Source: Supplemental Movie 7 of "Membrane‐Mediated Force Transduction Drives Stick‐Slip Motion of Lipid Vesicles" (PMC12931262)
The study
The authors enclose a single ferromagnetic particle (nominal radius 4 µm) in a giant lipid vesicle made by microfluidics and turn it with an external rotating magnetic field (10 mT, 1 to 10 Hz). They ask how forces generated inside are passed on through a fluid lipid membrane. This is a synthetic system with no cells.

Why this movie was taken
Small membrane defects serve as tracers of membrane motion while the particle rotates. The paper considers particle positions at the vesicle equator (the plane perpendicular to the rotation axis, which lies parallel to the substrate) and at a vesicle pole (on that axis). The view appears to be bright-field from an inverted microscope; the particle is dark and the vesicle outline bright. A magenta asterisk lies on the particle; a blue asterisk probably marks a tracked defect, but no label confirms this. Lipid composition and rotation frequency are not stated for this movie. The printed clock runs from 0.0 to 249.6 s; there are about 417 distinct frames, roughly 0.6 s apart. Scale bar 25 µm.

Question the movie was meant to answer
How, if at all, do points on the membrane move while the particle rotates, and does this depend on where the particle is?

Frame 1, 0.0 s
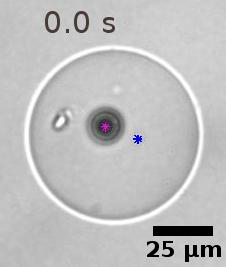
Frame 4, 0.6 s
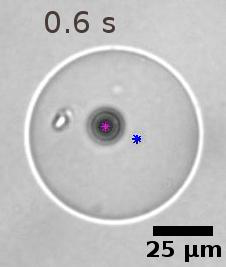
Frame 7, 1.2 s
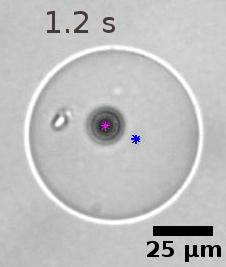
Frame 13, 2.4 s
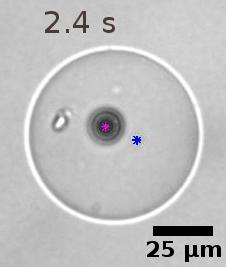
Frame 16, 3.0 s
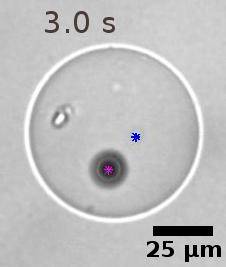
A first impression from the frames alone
The far-half vortex keeps the same sense and tilt when the motor moves from the equator to the opposite pole. Seen: from about 3 to 53 s the marked defect makes a loop over one face, along the outline past the far pole, and back. It recrosses the midline about 9 µm from the vesicle centre, almost where it started. With the particle at the other pole it repeats nearly the same loop three times. My panel readings give about 50 s for the first loop and about 63 to 67 s for later ones. Early on, the large body passes the other pole in the same direction, roughly a mirror image. Known: a torque about an axis in an otherwise symmetric system should give circulation about that axis, wherever the particle averages its position. Inference: a tilt with the same hand in both regimes suggests a cause fixed in the laboratory, such as the substrate, gravity or a tilted field. The notes proposed an off-axis push at the pole, but that cannot explain the first loop.

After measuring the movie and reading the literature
Far membrane whirl sits well off the pole
In one lipid vesicle with a spinning bead held at one side, the membrane on the opposite side circulated in closed loops centred about 50 degrees from the expected point, perhaps because the glass beneath slows the underside, though that cause was not tested.

The cause was not tested: no movie reverses the field, turns its axis or lifts the vesicle off the glass. The one comparison movie that could be measured, SM6, shows no reversal: 27 of 27 far-side tracks move upward, though its bead never reaches a pole. What follows concerns one vesicle.

A bead spinning inside a fluid lipid vesicle stirs the membrane as well as the water. When it settles at one side, the simple expectation is rings of flow about the line through that side and the opposite one. The paper says defects then move in circles parallel to the equator, and Fig. 6B shows the far defect crossing one face once.

The full track differs. In 4 of 4 loops the far defect crosses one face upward and returns down the far outline, taking 63-67 s once the bead is at or near the pole. Unmarked specks show the same reversal in 3 of 3 time windows: upward out to about 0.55 of the radius, downward beyond about 0.65. The far whirl is centred about 50 degrees from the expected pole.

The first reading needs correcting. The first loop does not belong to an equator regime, because the bead was spiralling polewards throughout. The loop is not fixed: its face crossing moved from 11 µm to about zero. The mirror image on the bead's side exists only early; later the large body circles the bead almost symmetrically.

The fast pass is probably on top, away from the glass. The resting bead looks ringed and slides more slowly when ringed, as the paper reports for the bottom. Defects step further while the bead is dark, but that evidence has a second reading, so the face is inferred.

A bead slightly off the pole does not explain the tilt: only a few degrees are allowed, and a low bead would push the far whirl the wrong way. A tilted field axis has the right pattern, but the orbit suggests 1-4 degrees, too little alone. In a simple calculation, glass drag displaces the far whirl 29-37 degrees upward with the near one on the bead, and displaces both when the bead circles near the equator. That matches the change on the bead's side. It underestimates the offset and predicts a rim speed about half of that measured. Glass drag is the best explanation (about 60%), perhaps helped by a small axis tilt.

The tilt is real in this vesicle, it qualifies one sentence of the paper, and its physics is probably ordinary.

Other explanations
1. Bead off the exact pole (about 5%). Late position is (-0.80, -0.05) R and its brightness (43.5) falls between values calibrated just above and below the equatorial plane, so it is off by only a few degrees. In the model a bead 5-10 deg low moves the far vortex 5-13 deg the opposite way (downward) and shifts the near one too.
2. Tilted field axis (about 18% as main cause; plausible contributor). The early orbit plane is tilted about 4 deg in y and 1 deg in z. A 5 or 10 deg torque tilt without a wall gives 10 or 23 deg far offset with the near vortex almost unmoved: right pattern, too small unless the tilt is much larger. The orbit plane is only an indirect measure of the field axis.
3. Weight of the bead or defects, or drift of the blue defect between streamlines (about 8%). A downward pull at the pole should by symmetry shift vortices along y (inference). The growing loop shows that some drift does occur.
4. Marker or tracking artefact (under 3%). Unmarked specks show the reversal.
5. Rigid rotation about a tilted axis (under 3%). The large body circles every 5-10 s (by eye) while the far defect takes 63-67 s.
Remainder: unknown causes, for example a local membrane patch or adhesion point.

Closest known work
Nearest opened: PMC12931262 (source): same data, point-torque and point-force picture, glass alters bead sliding and vesicle motion. It calls the polar loops parallel to the equator; left as new is that the far loops in this vesicle are not.
PMC13333194 (Chlamylipo, opened at passages): an encapsulated swimmer drives four vortices on a liposome membrane, fitted by two point forces on a sphere. Same class of flow; the passages read describe no torque at a pole and no displacement by glass.
Not opened (abstract only): PMC13597639, adhered vesicles in shear flow; PMC8831603, rotors in a viscous membrane.
From memory only, not found by searches: off-centre lateral vortices on vesicles held near a wall in shear flow, and theory of rotors on spherical membranes. These are leads, and they suggest the physics is known.

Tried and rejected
Fitting each blue loop as a tilted rigid circle was dropped: its ends reach y about 0.9 R, too tall for a circle through the midline points. A coarser wall model gave a false 14 deg offset with almost no wall and was replaced by a check. Averaging all specks together mixed the two faces. SM1 kymographs were dominated by dirt on the glass. The claim of the same tilt in both regimes was rejected as untestable here, since the first loop is a spiral, not an equator run. Searches in checks found no paper on a vortex displaced by glass on an internally driven vesicle.

